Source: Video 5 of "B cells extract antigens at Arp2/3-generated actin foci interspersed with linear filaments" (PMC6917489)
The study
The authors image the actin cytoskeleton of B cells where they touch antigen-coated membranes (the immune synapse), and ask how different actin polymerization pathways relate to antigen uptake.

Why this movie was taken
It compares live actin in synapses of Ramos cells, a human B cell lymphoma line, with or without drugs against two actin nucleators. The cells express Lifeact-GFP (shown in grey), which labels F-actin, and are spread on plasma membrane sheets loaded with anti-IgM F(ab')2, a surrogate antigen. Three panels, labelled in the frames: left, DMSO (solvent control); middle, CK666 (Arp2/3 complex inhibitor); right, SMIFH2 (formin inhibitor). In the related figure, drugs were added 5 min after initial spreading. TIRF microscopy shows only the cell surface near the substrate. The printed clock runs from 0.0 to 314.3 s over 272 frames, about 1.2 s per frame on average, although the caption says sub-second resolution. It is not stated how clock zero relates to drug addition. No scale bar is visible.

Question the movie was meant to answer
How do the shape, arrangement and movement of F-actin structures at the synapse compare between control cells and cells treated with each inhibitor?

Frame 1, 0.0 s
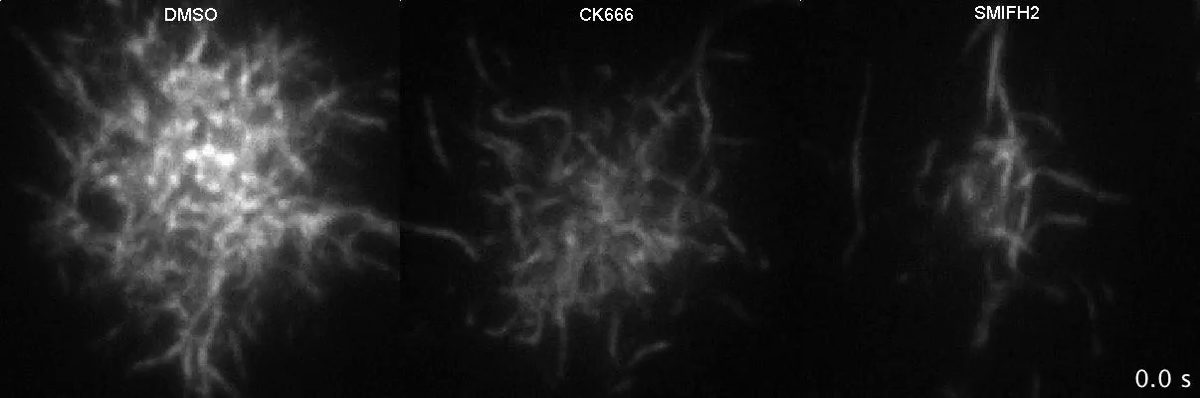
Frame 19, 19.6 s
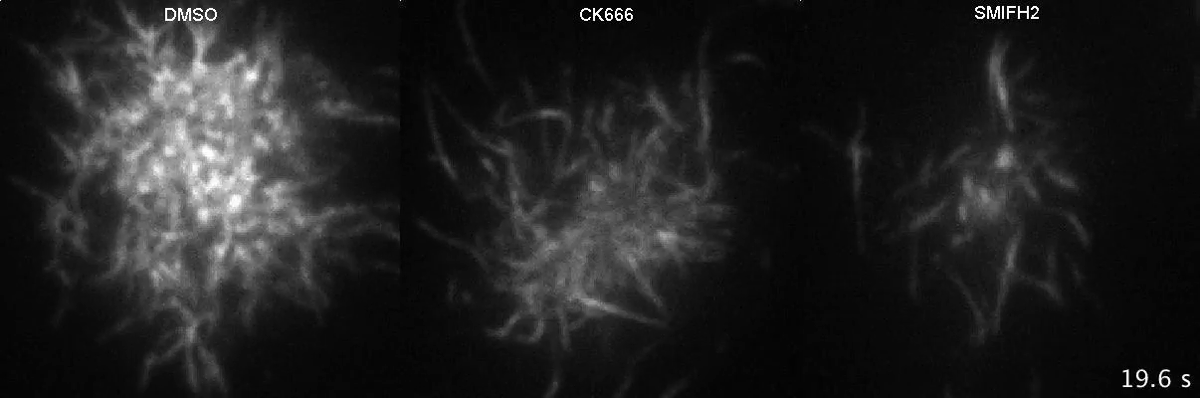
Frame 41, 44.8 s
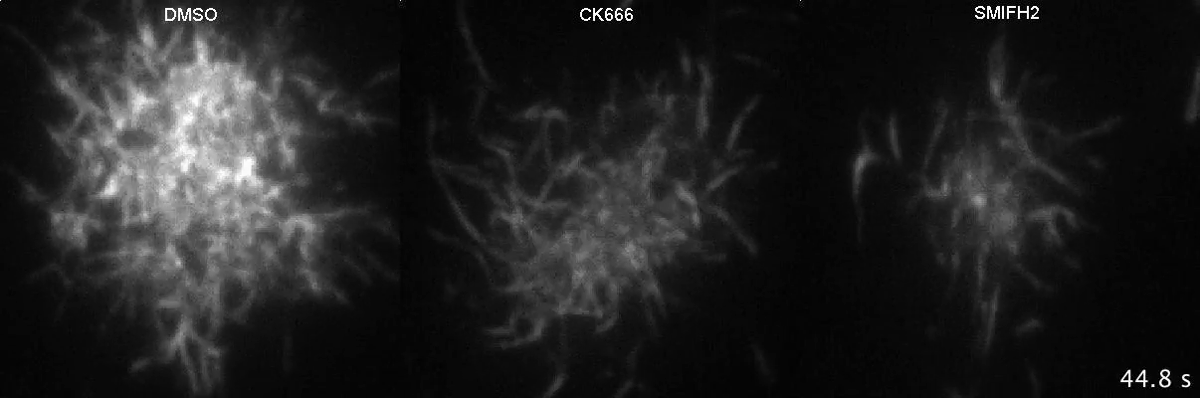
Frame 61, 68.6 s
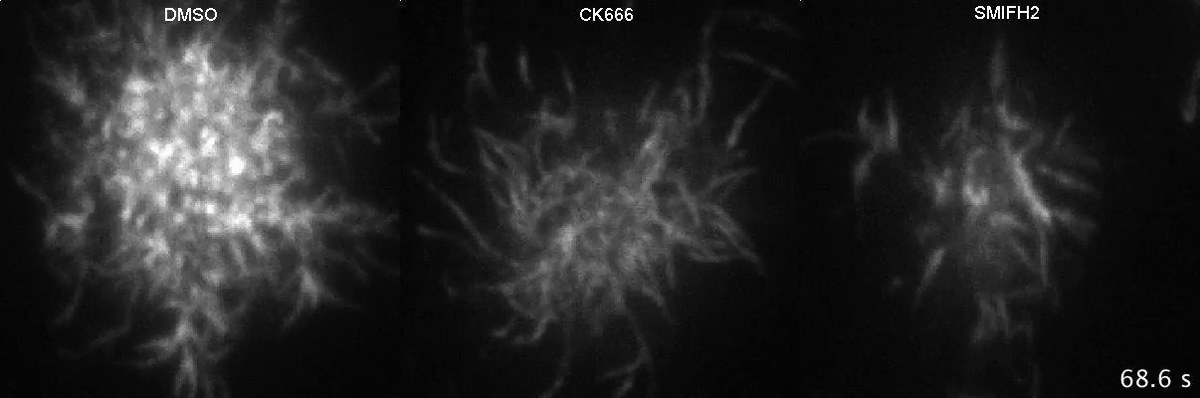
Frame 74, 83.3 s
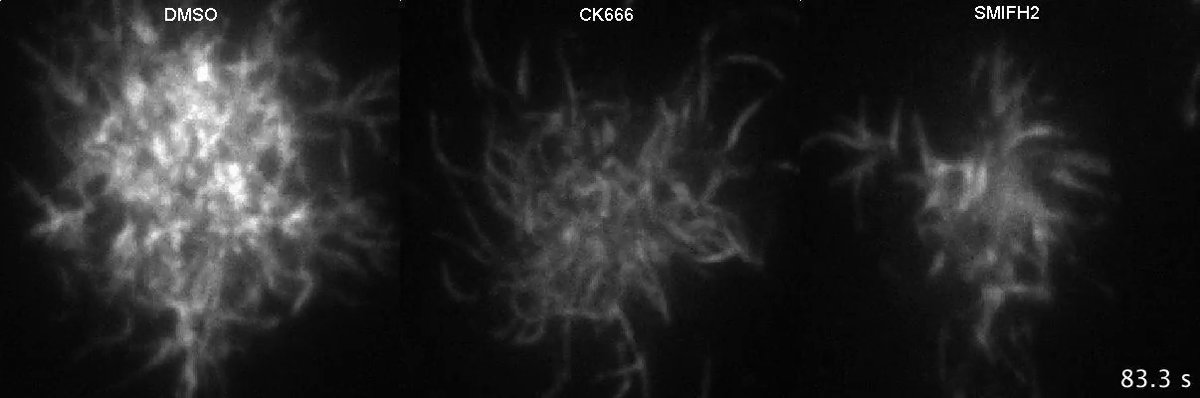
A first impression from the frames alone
A single detached fibre gains a node, then branches into a small star. Seen: a lone, nearly straight fibre at 0-16 s carries a compact bright node partway along it at about 20-25 s, becomes Y-shaped by 34-45 s, forms a branched cluster by 52-69 s and a star of fibres reaching toward the cell centre by 79-83 s. Shorter fibres remain there until about 106 s. The dark surroundings make this the clearest view of a node preceding a multi-fibre aster. Established: Arp2/3 can nucleate branches on existing filaments, and branched filaments can be zippered into bundles. Inference: this could be local Arp2/3-driven aster formation on an old fibre under formin inhibition. Other fibres landing in the TIRF field or sliding into a crossing would look similar.

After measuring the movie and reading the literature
Actin spike beside B cell becomes branched star
Next to one drug-treated B cell, a thin actin spike gains a bright knot where a fainter fibre crosses it and the site becomes a small star that later joins the cell's edge; what builds the knot was not labelled, and similar knots occur without the drug.

What cannot be tested comes first: this movie has Lifeact only, so neither Arp2/3 nor membrane can be checked at this site, and the proxy test in other movies was mostly negative.

The event itself, seen once in one SMIFH2-treated cell, is real but is not a star grown from one lone fibre. A near-vertical fibre stands left of the synapse at frame 1. A faint side filament is already beside it and lies across it by about frame 10. The bright node forms there: its smoothed peak rises from 41 to 97 by frame 37, and node-box signal doubles by frame 41 while the fibre on either side loses little. It exceeds simple overlap of the two fibres in 14 of 15 frames, but already at frame 1, so the crossing may have fallen on a brighter stretch. A second crossing on the same fibre gave no lasting node. Background is steady and no frames repeat.

The arms have different origins. One long arm appears and vanishes over its whole length. The right-hand spike arises independently and is bridged at frames 48-54. Two short arms lengthen from the cluster at frames 63-69 and the lower one is withdrawn by frame 79, with noisy tips. Most arms point away from the cell. Parallel upright spikes later stand beside the site, which joins the synapse by about frames 117-130. This looks like a peripheral protrusion with filopodia; that it is membrane-bound is inference.

Similar nodes occur in the DMSO panel and in Videos 6 and 7 without inhibitor, so nothing supports a formin-inhibitor effect. One recurrent node in Video 6 is ARPC2-bright (12 of 18 frames above its arms by ratio). But other star-like maxima were ARPC2-enriched over their arms in only 74 of 231 detections there and 95 of 226 in Video 11; DIAPH1 in 63 of 223 in Video 7 (permissive detector, repeated sites). Lifeact shape therefore does not identify Arp2/3.

The source paper reports fibres emanating from ARPC2 foci, filopodia from DIAPH1 spots, membrane-labelled peripheral filopodia, and elongated motile foci after SMIFH2, not this event. Arp2/3 puncta within fibroblast filopodia (PMC2639383) are the nearest precedent.

Judgement (inference): about 60% a filopodial contact that gains an actin focus and becomes a small protrusion, 28% contact changes alone, 10% an Arp2/3 aster from one old fibre, 2% artefact. ARPC2 and membrane imaging in SMIFH2-treated cells, with and without CK666, would decide.

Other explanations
(a) Contact changes only: overlapping filopodia settling into the TIRF field with no local nucleation, about 28%. For: whole-length flicker, pre-existing side filament, independent spike, no ARPC2 rule at star-like crossings, a three-way junction in Video 6 with ARPC2 57 against 49 inside the cell. Against: node rises above simple overlap while flanks stay nearly constant, and arms extend from the cluster.
(b) Arp2/3-driven aster from one old detached fibre, as first proposed, about 10%. For: node before arms, net gain, one ARPC2-bright node in Video 6. Against: part of the star comes from an independent neighbour, some arms pre-exist, the site becomes cell edge, most star-like maxima are not ARPC2-enriched over their arms.
(c) Display, drift or illumination artefact, about 2%: flat background, local rise, fixed axis.
(d) A specific effect of SMIFH2: not supported. One node in the DMSO panel and nodes in two untreated cells look alike, but frequency was not compared and there is one cell per condition. SMIFH2 also inhibits myosins (PMC8121067, abstract only).

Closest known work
Nearest: PMC2639383 (passages read): Arp2/3 puncta appear and disappear within filopodia of spreading mouse fibroblasts, coincide with rises in actin, incorporate actin monomer, and are proposed as regions of lamellipodial activity; angled and divided filopodia were absent with dominant-negative Rac1. What is left as new: only that, in one SMIFH2-treated B cell, an actin node on a peripheral fibre precedes a multi-armed star; Arp2/3 is not shown here.
PMC6917489 (source, read): foci emit and are linked by fibres in Ramos cells; differs in being in the synapse and without formin inhibitor.
PMC5316839 (passages read): Arp2/3-dependent stars and asters in the HeLa cortex; no seed fibre, hours of adhesion.
PMC2538570 and PMC5651867 (abstracts only): bundles from Arp2/3 networks in vitro; Arp2/3 at filopodial tips before a second extension.

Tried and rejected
"The node is probably Arp2/3-rich" (my first report): withdrawn after the star-node counts in Videos 6 and 11. Redistribution along the fibre: flanks lose far less than the node gains. Simple overlap of two fibres: exceeded in 14 of 15 frames, though also before crossing at frame 1. Repeated frames or illumination jump: not found. All arms growing from the node: rejected. SMIFH2-only structure: not supported. CK666 panel, left side: moving and crossing fibres without a comparable persistent node by eye, uncounted, one cell; this is what an Arp2/3 role would predict but is too weak to use. Fig 6 video 4: edge too blurred, and DiI marks the antigen sheet, not the cell. No micrometre speeds: scale-bar length in the matching figure is not stated.

